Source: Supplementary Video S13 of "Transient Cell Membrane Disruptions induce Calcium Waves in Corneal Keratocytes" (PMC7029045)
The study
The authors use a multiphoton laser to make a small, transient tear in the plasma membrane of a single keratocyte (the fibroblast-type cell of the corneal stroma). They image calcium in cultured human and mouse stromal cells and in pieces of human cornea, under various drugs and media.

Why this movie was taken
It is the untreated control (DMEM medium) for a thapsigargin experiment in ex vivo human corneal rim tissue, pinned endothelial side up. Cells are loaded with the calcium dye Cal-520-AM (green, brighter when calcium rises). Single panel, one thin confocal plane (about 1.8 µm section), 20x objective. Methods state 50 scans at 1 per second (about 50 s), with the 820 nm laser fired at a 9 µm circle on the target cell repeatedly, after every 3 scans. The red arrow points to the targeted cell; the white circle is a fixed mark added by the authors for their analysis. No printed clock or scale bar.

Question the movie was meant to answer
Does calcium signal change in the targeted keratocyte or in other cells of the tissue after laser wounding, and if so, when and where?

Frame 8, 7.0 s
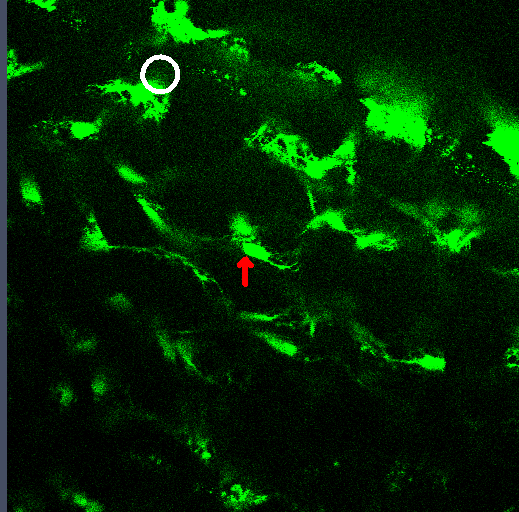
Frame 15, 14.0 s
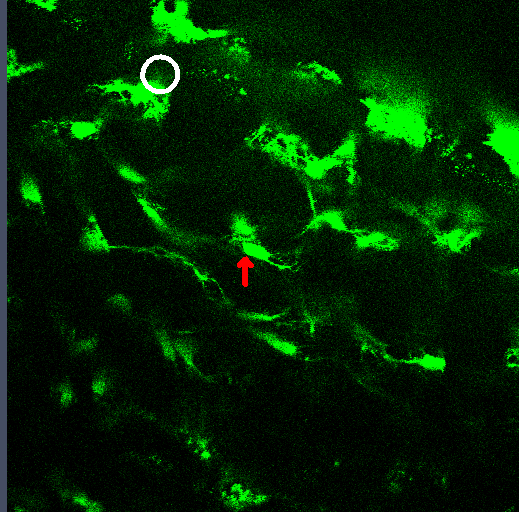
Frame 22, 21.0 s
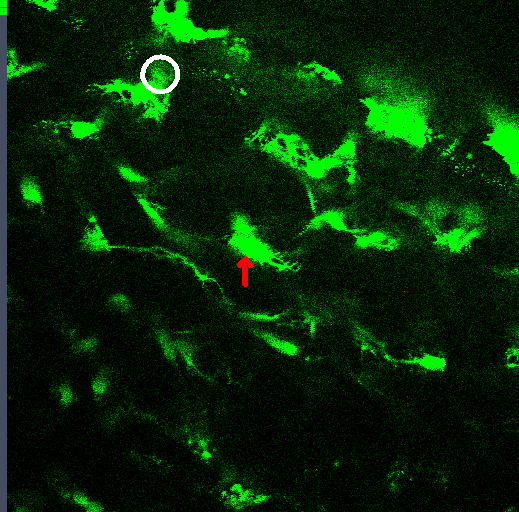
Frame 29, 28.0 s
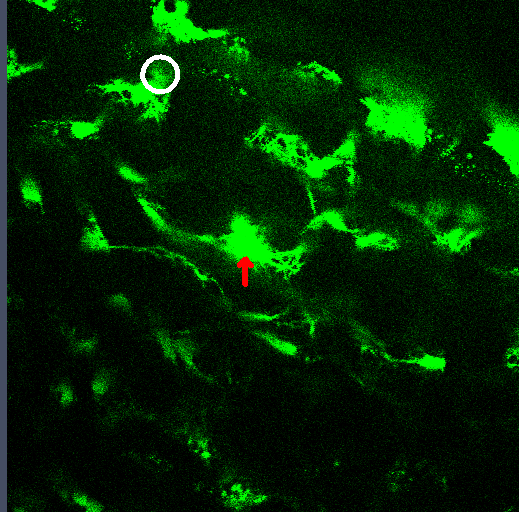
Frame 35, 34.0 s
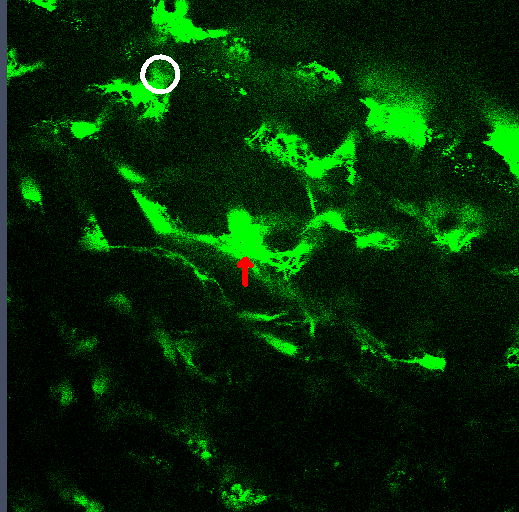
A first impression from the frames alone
A distant site raises calcium in the same scan as the wounded keratocyte, with no visible wave between them. Frames: the circled patch begins to brighten faintly at 16 s, the scan in which the target first rises, and is near its plateau by 19 s. Unsaturated cells and matrix between them stay flat, and cells closer to the wound respond 6-15 s later or not at all. Known: ATP diffusion and ordinary glial calcium waves are much slower than this would require if the scan interval really is 1 s. Inference: either a fast, out-of-plane link exists (a long thin process, electrical coupling, a nerve fibre or a mechanical pull through collagen), or the coincidence is spontaneous. A corneal nerve crossing the stroma is a candidate the background does not consider.

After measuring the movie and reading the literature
Hidden laser pauses probably make distant response look instant
A patch about 150 micrometres from the wounded corneal cell brightens in the same recorded frame as the wounded cell, but the recording very probably skips several seconds at each laser shot, including just before that frame, so no unusually fast signal is needed.

Not testable here: there are no time stamps, no unwounded rim, no depth stack and no nerve label, so neither cause nor route is shown. What is seen is this. In one human corneal rim, a laser tears one keratocyte and a patch about 150 um away brightens in the same recorded frame. The patch steps up at frame 17 and jumps at frame 20; the target's unsaturated flank does the same. Tissue along the line between them stays flat, and processes nearer the wound follow at frames 20 to 32. It is not overlay or drift. The sharp co-onset occurs in 1 of 6 rim movies; one other, S27, is borderline.

The reading that this demands a fast hidden link is not supported, because the recorded frames very probably do not tick evenly. A corner mark appears every third frame in 6 of 6 rim movies, matching the stated laser schedule, and once in 2 of 2 culture recordings. In 6 of 6 rim movies the transition after a mark carries 62-81% of all brightening and 62-76% of all fading; in the two cultures the share of brightening is about a third. Shots could make calcium step up. Fading that steps down far from the laser is better explained by missing time, and S11 shows it clearly (74%, 29 blocks). S12 is weaker (57%), and S13 and S14 have too few fading blocks and do not show it clearly. Target decays give a gap of about 4.5-6 scan intervals. This is inference, about 85% likely.

The 16-to-17 transition is such a gap. The needed speed drops to about 20-30 um/s, beside 22.6 um/s for gap-junction-linked astrocytes, and lower if signalling began at one of five earlier shots. Clipping of 57% of the target core would hide an early start, and both sites show weak hints of one. Chance is a serious rival: in 2 of 5 other rims distant cells rise before the target's main rise.

The authors circle this patch as the farthest responder and plot distance, not time; Figs. 4, 5 and 9 all do so. They also say that responders often lacked a visible connection. A 1.8 um section can miss a chain of cells, and ATP can diffuse past others; neither was tested in this movie. A nerve or mechanical link remains possible at about 4-5%. What is left is a practical caution for these six rim movies: frame number should not be read as seconds.

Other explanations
1. Coincidence: a spontaneous or unrelated rise in the same gap (about 30%). For: early off-path rises in 2 of 5 other rims; possible creep of the patch before frame 17; flat strips between. With a pause, unrelated rises also tend to appear in frames after marks. Against: both sites also share the frame-20 step, though a pause would force that. The deciding test, an unwounded rim recording, does not exist among these movies.
2. Fast special link (nerve fibre, long process, electrical or mechanical) (about 5%). For: same-scan onset, nearer processes later. Against: the time limit that demanded it is gone if the pause is real; no fibre seen in plane; no lasting tissue shift; 0 of 5 repeats. Nerve label, z-stack and block are not testable here.
3. A second laser region at the circled site (about 3%). For: abrupt step and plateau. Against: authors label it a responder. My colour-mark check there was inconclusive because the ring filled the box.
4. Focus, drift or overlay (about 2%). Against: local, sustained, neighbouring saturated cell unchanged, no shift.
Rival to the pause itself: each shot directly steps calcium or bleaches dye. It could explain steps near the target, but not the locked decay in S11 far from it. Flat S13 cells show no locked steps (0.77, -0.69, 1.09), but flat S11 cells do fade mostly in the marked gap (-6.26, -2.27, 0.87).

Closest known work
PMC7029045 (source, opened): same patch circled, unconnected responders acknowledged; no timing. PMC5640625 (opened), nearest outside paper: cultured astrocytes, 22.6 um/s near (gap junctions) and 9.3 um/s far (diffusing ATP), patchy responders 100-300 um away; same kind of off-path response, different cell. PMC3629559 (opened): fly epidermis laser wound, 6.9 um/s to 39 um through gap junctions, continuous. PMC7771078 (not opened; search text only): laser injury of single heart cells. Left as new: nothing biological; only the caution that frame number is probably not elapsed time in these rim movies. Searches on corneal nerve-keratocyte and spontaneous keratocyte calcium found no match beyond the source.

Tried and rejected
Overlay, drift and spliced frames; global gain change (flat S13 cells move about 1 level); a visible straight-line wave (none in frames 17-22). Inconclusive: colour mark for a second laser region; locking of the patch's own decay; far decay in S13, S14, S27 and S28. The S14 circle-rise interval fit hit its upper limit and was not used. My first locking fractions included unequal numbers of each transition; the balanced recount replaces them and agrees.

